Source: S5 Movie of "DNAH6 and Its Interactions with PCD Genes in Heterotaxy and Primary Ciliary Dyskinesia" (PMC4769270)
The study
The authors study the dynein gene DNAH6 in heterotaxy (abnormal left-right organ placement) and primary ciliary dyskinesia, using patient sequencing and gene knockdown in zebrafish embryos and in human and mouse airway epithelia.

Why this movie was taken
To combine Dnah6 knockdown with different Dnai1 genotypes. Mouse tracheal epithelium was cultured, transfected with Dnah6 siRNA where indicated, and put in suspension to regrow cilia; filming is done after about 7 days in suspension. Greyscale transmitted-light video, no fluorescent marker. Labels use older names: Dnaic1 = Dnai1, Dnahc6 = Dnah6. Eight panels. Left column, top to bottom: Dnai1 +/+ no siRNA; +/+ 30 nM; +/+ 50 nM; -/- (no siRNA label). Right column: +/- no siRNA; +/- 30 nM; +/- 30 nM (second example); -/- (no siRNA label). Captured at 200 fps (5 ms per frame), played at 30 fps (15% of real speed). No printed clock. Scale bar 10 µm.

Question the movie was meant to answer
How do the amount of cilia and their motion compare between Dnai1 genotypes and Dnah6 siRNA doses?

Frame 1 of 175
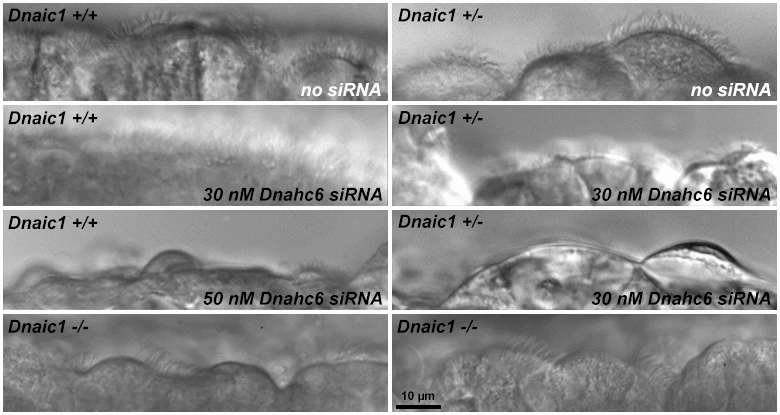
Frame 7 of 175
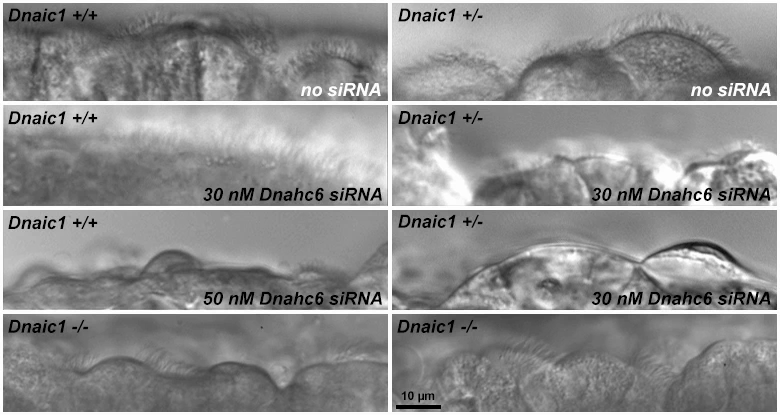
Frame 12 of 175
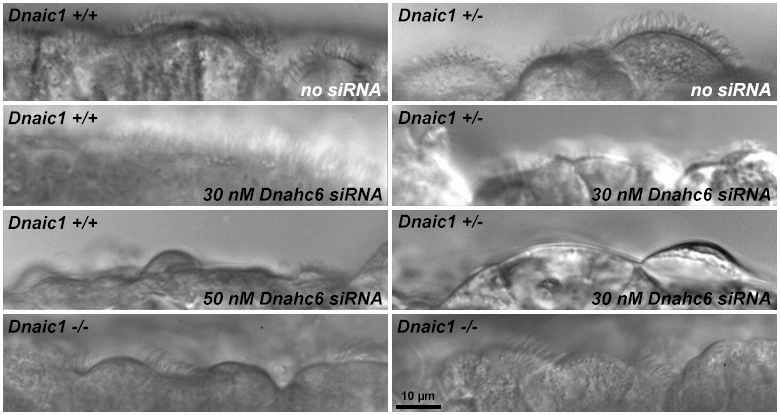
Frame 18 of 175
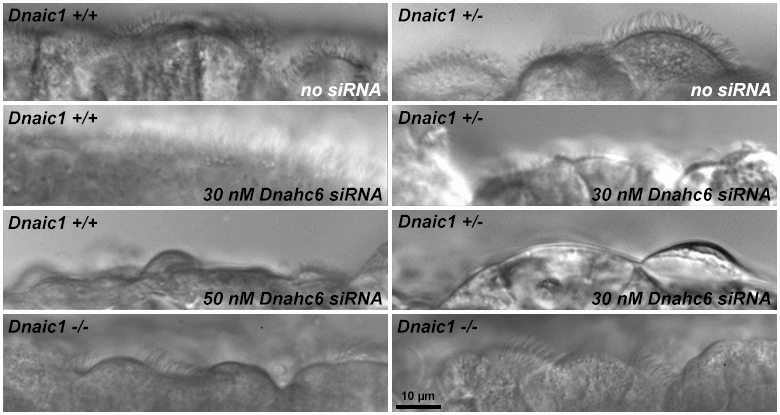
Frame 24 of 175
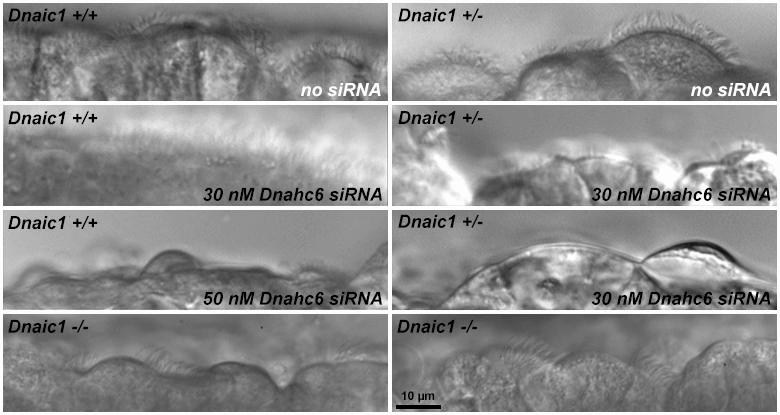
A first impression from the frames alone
Knocking down a dynein heavy chain goes with missing cilia, whereas losing Dnai1 leaves cilia built but still. Seen: -/- cells carry slanted, motionless cilia. +/+ cells at 50 nM have only a few faint, still tufts, and some +/- cells at 30 nM are smooth. Known: loss of axonemal dynein arms usually impairs beating without stopping cilia from being built, and the -/- fields fit that. Inference: Dnah6 may have a role in building or maintaining cilia, or partly assembled dynein may disturb axoneme assembly. siRNA toxicity, off-target effects or delayed differentiation could also remove cilia. No scrambled siRNA panel is shown, so transfection harm is not excluded here.

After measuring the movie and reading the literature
Dnah6 knockdown thins cilia; Dnai1-null cilia stand still
In the few filmed fields of regrown mouse windpipe cells, those given siRNA against the motor gene Dnah6 had fewer cilia (one field of three had none), while cells lacking the motor gene Dnai1 had cilia that did not beat; the paper already says this, and the cause of the thinning is untested here.

The decisive tests are missing: no scrambled siRNA, second siRNA, rescue or Dnah6 knockout accompanies this mouse experiment's movie, and the Dnai1 -/- cells received no siRNA. What follows concerns a few fields, not all cells.

What is seen. Both Dnai1 -/- fields (2 of 2) carry slanted cilia about 3-5 µm long, like the untreated +/- field, between bare domes. Neither beats: no column shows motion, and in the one tuft tested a 0.25 px movement would have stood out. A faint 14-17 Hz signal before correction is probably vibration or compression, but this was not proven. Among three affected Dnah6 knockdown fields, one is wholly bare, one has a single short still tuft, and one keeps a fringe with a moving tuft (27% of columns). The contrast is of degree, and the first reader's 'both +/- fields' is too broad. Fig 4C substitutes another, clearly ciliated +/- 30 nM field.

Other movies. Dnah5 +/- cells at 30 nM are nearly bald beside beating +/+ cells. Human knockdown leaves patchy short cilia in 3 of 3 fields, with much weaker but not absent motion compared with the control. The Dnai1-null half appears nowhere else.

The paper reports this. The S5 legend contrasts thinned, partly bare knockdown epithelium with 'completely immotile' Dnai1-null cilia. The text calls it a ciliogenesis defect with FOXJ1, CCNO and MCIDAS unchanged, and proposes a unique role for DNAH6 in axoneme stability.

The cause is unsettled. One siRNA was used. S9 Fig shows about 65% and 50% of transcript left, whereas the text says 50-70% reduction and ablation. In the laboratory's later assay, scrambled controls ciliated only 16% of the surface, so bare fields are common. Against my preferred doubt, Dnai1 and Dnah5 siRNA did not significantly reduce ciliation there, arguing against general transfection harm, and Ccdc39 siRNA cut it to 4%; CCDC39/40 patients' cilia lack DNAH6 among other parts. Conversely, brothers with a DNAH6 frameshift had no respiratory history. Dual arm loss shortens Chlamydomonas cilia but cannot explain wild-type cells at 50 nM.

I rate siRNA, culture or field-choice effects (45%) and a true building role (40%) as nearly equal. Nothing in the observation is new; the useful residue is the mismatch in reported knockdown strength.

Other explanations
1. Dnah6 truly supports axoneme building or stability (about 40%). For: siRNA and shRNA in two species, dose response, thinner cilia and about 30% central-pair defects with normal outer arms; FOXJ1, CCNO, MCIDAS unchanged; Ccdc39 siRNA cut ciliation to 3.8 ± 7.6%, and CCDC39/40 patients' cilia lack DNAH6. Against: CCDC39/40 loss removes many other parts and cilia still form; weak knockdown; human DNAH6 frameshift without respiratory history; zebrafish KV cilia number unchanged (S8 caption).
2. Dual inner and outer arm deficit (about 10%). For: Chlamydomonas lacking both arms has short cilia, lacking one has full length; double heterozygotes for assembly factors regrow short cilia when protein synthesis is blocked. Against: cannot explain +/+ 50 nM.
3. Delayed or fewer multiciliated cells (about 5%). Against: the same transcripts unchanged, though the mouse dose is not given and protein or cell counts are absent.
4. Focus hiding cilia: contributes to the first +/- 30 nM field and parts of +/+ 50 nM; not to the sharp bare edge of the second +/- field.

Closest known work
Nearest: PMC4769270 (opened; source), same observation and near-identical inference; nothing is left as new in the observation. What remains is a critique: S9 against text on knockdown strength.
PMC7464104 (opened; same laboratory, 2020): similar mouse suspension assay; Dnai1 or Dnah5 siRNA leaves ciliation unchanged with 50% immotile, Ccdc39, Foxj1 and Cand1 siRNA reduce it; scrambled control. Differs: no Dnah6, four-siRNA cocktail, no Dnai1 null.
PMC11274998 (opened): CCDC39/40 patients' cilia lack DNAH6, DNAH1, DNAH7 but cilia are present. Differs: ruler defect.
PMC10324608 (opened): homozygous DNAH6 frameshift, infertile brothers with no respiratory history; airway cilia not the focus.
PMC6825154 (opened): DNAH6 missense, short or absent sperm flagella lacking central pair, no other PCD symptoms.
PMC12633742 (opened): Dnai1 deletion in mouse airway culture gives outer-arm loss and immotile cilia, like the -/- panels.
PMC11020789 (opened): Chlamydomonas, loss of both arms shortens cilia, one alone does not.

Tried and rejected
Raw temporal SD ranked the bare +/- field as mobile; rejected as slow drift after correction. Beat frequencies not reported: keyframes add power at 8.3 Hz and harmonics, and the clip lasts 0.875 s. Length and coverage statistics not attempted: one or two fields per condition, differing focus. 'Nearly motionless' for human S2 withdrawn, since up to 0.59 of columns exceed threshold. General siRNA toxicity downgraded after the same-laboratory controls. One search for a Dnah6 knockout mouse found none.

